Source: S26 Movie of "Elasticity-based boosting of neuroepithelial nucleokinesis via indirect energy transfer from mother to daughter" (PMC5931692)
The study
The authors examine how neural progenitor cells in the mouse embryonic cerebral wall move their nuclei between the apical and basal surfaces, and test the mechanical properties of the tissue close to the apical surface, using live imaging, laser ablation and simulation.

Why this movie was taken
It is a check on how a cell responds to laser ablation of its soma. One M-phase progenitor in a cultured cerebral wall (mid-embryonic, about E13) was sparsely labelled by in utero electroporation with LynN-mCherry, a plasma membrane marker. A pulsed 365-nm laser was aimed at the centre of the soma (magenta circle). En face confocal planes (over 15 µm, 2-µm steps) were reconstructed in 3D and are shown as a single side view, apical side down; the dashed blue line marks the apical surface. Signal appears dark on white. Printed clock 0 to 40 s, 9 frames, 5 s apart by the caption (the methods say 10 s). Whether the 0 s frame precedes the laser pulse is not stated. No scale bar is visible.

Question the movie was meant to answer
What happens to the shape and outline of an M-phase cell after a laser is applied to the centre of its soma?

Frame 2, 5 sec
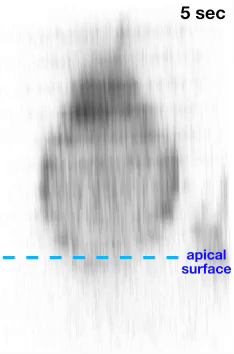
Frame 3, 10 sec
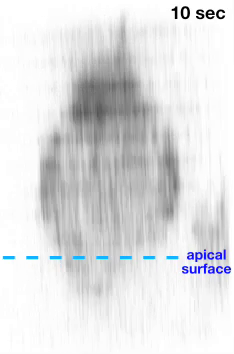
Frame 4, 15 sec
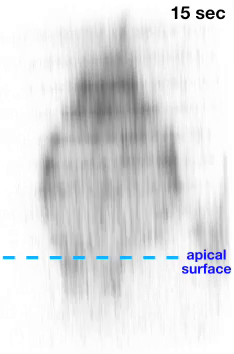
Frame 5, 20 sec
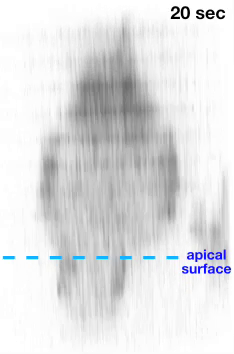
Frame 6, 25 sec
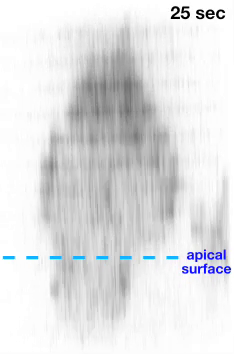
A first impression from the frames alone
Central laser damage makes the mitotic cell herniate into the ventricle while its lateral and basal outline is largely kept. Seen: no lobe is resolved at 0 s; the apical end fills out at 5 s; a membrane-outlined lobe lies beyond the apical surface by 10 s and reaches about three-quarters of soma width by 40 s. The flanks and basal strand largely hold, with no visible burst. Inference: the soma holds or receives pressure that finds its easiest release through the ventricular face, even though the target was central. Stored mitotic pressure, neighbours' push, water uptake and a weakened apical cortex all remain possible. This is one cell with no unablated control.

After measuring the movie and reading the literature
Laser-hit dividing brain cell bulges into ventricle
In the one dividing brain progenitor filmed from the side, a laser pulse to its middle was followed within 40 seconds by a membrane-bound lobe growing out of its ventricle-facing end while the rest of the cell lost its roundness; the source paper names and shows this same lobe in this same cell.

First, the limits: this is one ablated cell seen from the side (lobe in 1 of 1). No sham pulse, off-centre target or repeat exists in the movies opened, so cause and direction are untested.

The finding is real, and it is the paper's own stated result. A rounded M-phase progenitor sits against the ventricular surface. After the pulse its label fades, and a membrane-bounded lobe grows past the apical line. With a threshold tied to each frame's brightness, its tip moves from 0.3 to 5.9 µm beyond the line and it reaches 8.2 µm wide against a 10.6 µm soma. Fading runs the wrong way to create it, the upper cell stays nearly in place, and the paper's z-sections show closed rings outside the tissue only after ablation. None of 4 unablated cells or pairs seen from the side shows such a lobe in the frames viewed, though these are slower movies, not sham controls.

'Outline largely kept' is weaker. In this projection the soma narrows by only 2-4%, but z-sections of the same cell become smaller and angular, and Fig 3H shows section area falling to about 0.7 by 60 s. Movie S8 shows collapse as neighbours move in.

Why the ventricular side? My best account (inference, about 0.45) is that the hit cell loses resistance, the compressed subapical zone squeezes it, and contents leave by the one face with no neighbours. The authors say most of this: continuous membrane, lost stability or more fluid cytoplasm, external compression, protrusion in parallel with shrinkage. Measurements against it: the lobe grows before side-view narrowing, and its rough gain is 2-4 times the somal loss, with total volume up 11-15% from 5 to 40 s at all four thresholds. That favours some water entry, but one blurred projection cannot prove it. Laser weakening of the apical cortex also remains open: the aim plane was only 5 µm from the surface, though the lobe lies about 1.2 µm to one side of the target.

S2B labels the 0-s frame 'before ablation'. The interval stays contradictory, 5 s in the legend and 10 s in Methods.

The nearest outside result is that undamaged mitotic MDCK cells push out of confinement by pressure and actomyosin. Nine searches found no other ventricular lobe after somal ablation. Since the source names, pictures and interprets the lobe, it scores low; only its kinetics and the uncertain volume balance are additional.

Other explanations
1) Laser weakened the apical cortex in its path and the cell's own mitotic pressure inflated it, about 0.25. For: the aim plane is 5 µm from the surface; mitotic cells carry raised pressure (review). Against: lobe centre lies about 15 px (1.2 µm) to one side of the laser x position, though horizontal shift of up to 4 px and damage spread make this weak. Off-axis targeting is the missing test.
2) Water entry and swelling as main driver, about 0.25. For: rough total volume rises 11-15% from 5 to 40 s at all four thresholds, and the lobe precedes side-view narrowing. Against: single projection, z-blur, and M-phase sections shrink in Fig 3H.
3) Drift, fading, display or reconstruction artefact, under 0.03.
4) Normal mitotic behaviour, under 0.02: 0 of 4 unablated cells or pairs has a lobe; the S14 cell edge stays within 1.8 µm over 100 decoded frames and S17 within 9 px. These have minute-scale intervals, and S14 and S15 use Lifeact, so they are not sham controls.

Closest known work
PMC5931692 (source, opened): same cell, same protrusion, near-identical reading; what is left as new is only lobe kinetics and a rough volume balance. PMC4696517 (opened, passages): mitotic MDCK cells that cannot make room push out of micropillar confinement using actomyosin and hydrostatic pressure; similar escape to free space, but whole undamaged cells, active, and reduced when the cortex is perturbed. PMC7423972 (opened, passages; review): raised mitotic pressure and tension, pressure release by polar blebs; no laser-hit neuroepithelial cell in those passages. PMC8343001 (opened, passages): apical junction ablation and recoil in the cerebral wall; no somal lobe in those passages. PMC5709380 (opened for laser or ablation, no match; abstract read): bleb growth depends on the size of the weakened cortex.

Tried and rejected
Fading, drift, repeated frames and threshold choice as causes of the lobe: rejected. First volume estimate with a low local threshold gave a false 114 µm3 lobe at 0 s and was discarded. Somal widths in a check were clipped by a mask and not used. Automatic radius in S9 went 80.5 and 83 px before the pulse to 74.5 px at the end; its own pre-pulse jitter is 2.5 px and neighbouring membrane can capture it, so it is weak support. First S14 edge measurement was cropped and repeated. A strong neck at the apical plane, suggested by S2C, is only slight in the side view, so it is not claimed. Nine literature searches found no ventricular lobe after somal ablation beyond the source; this is limited to titles and abstracts.

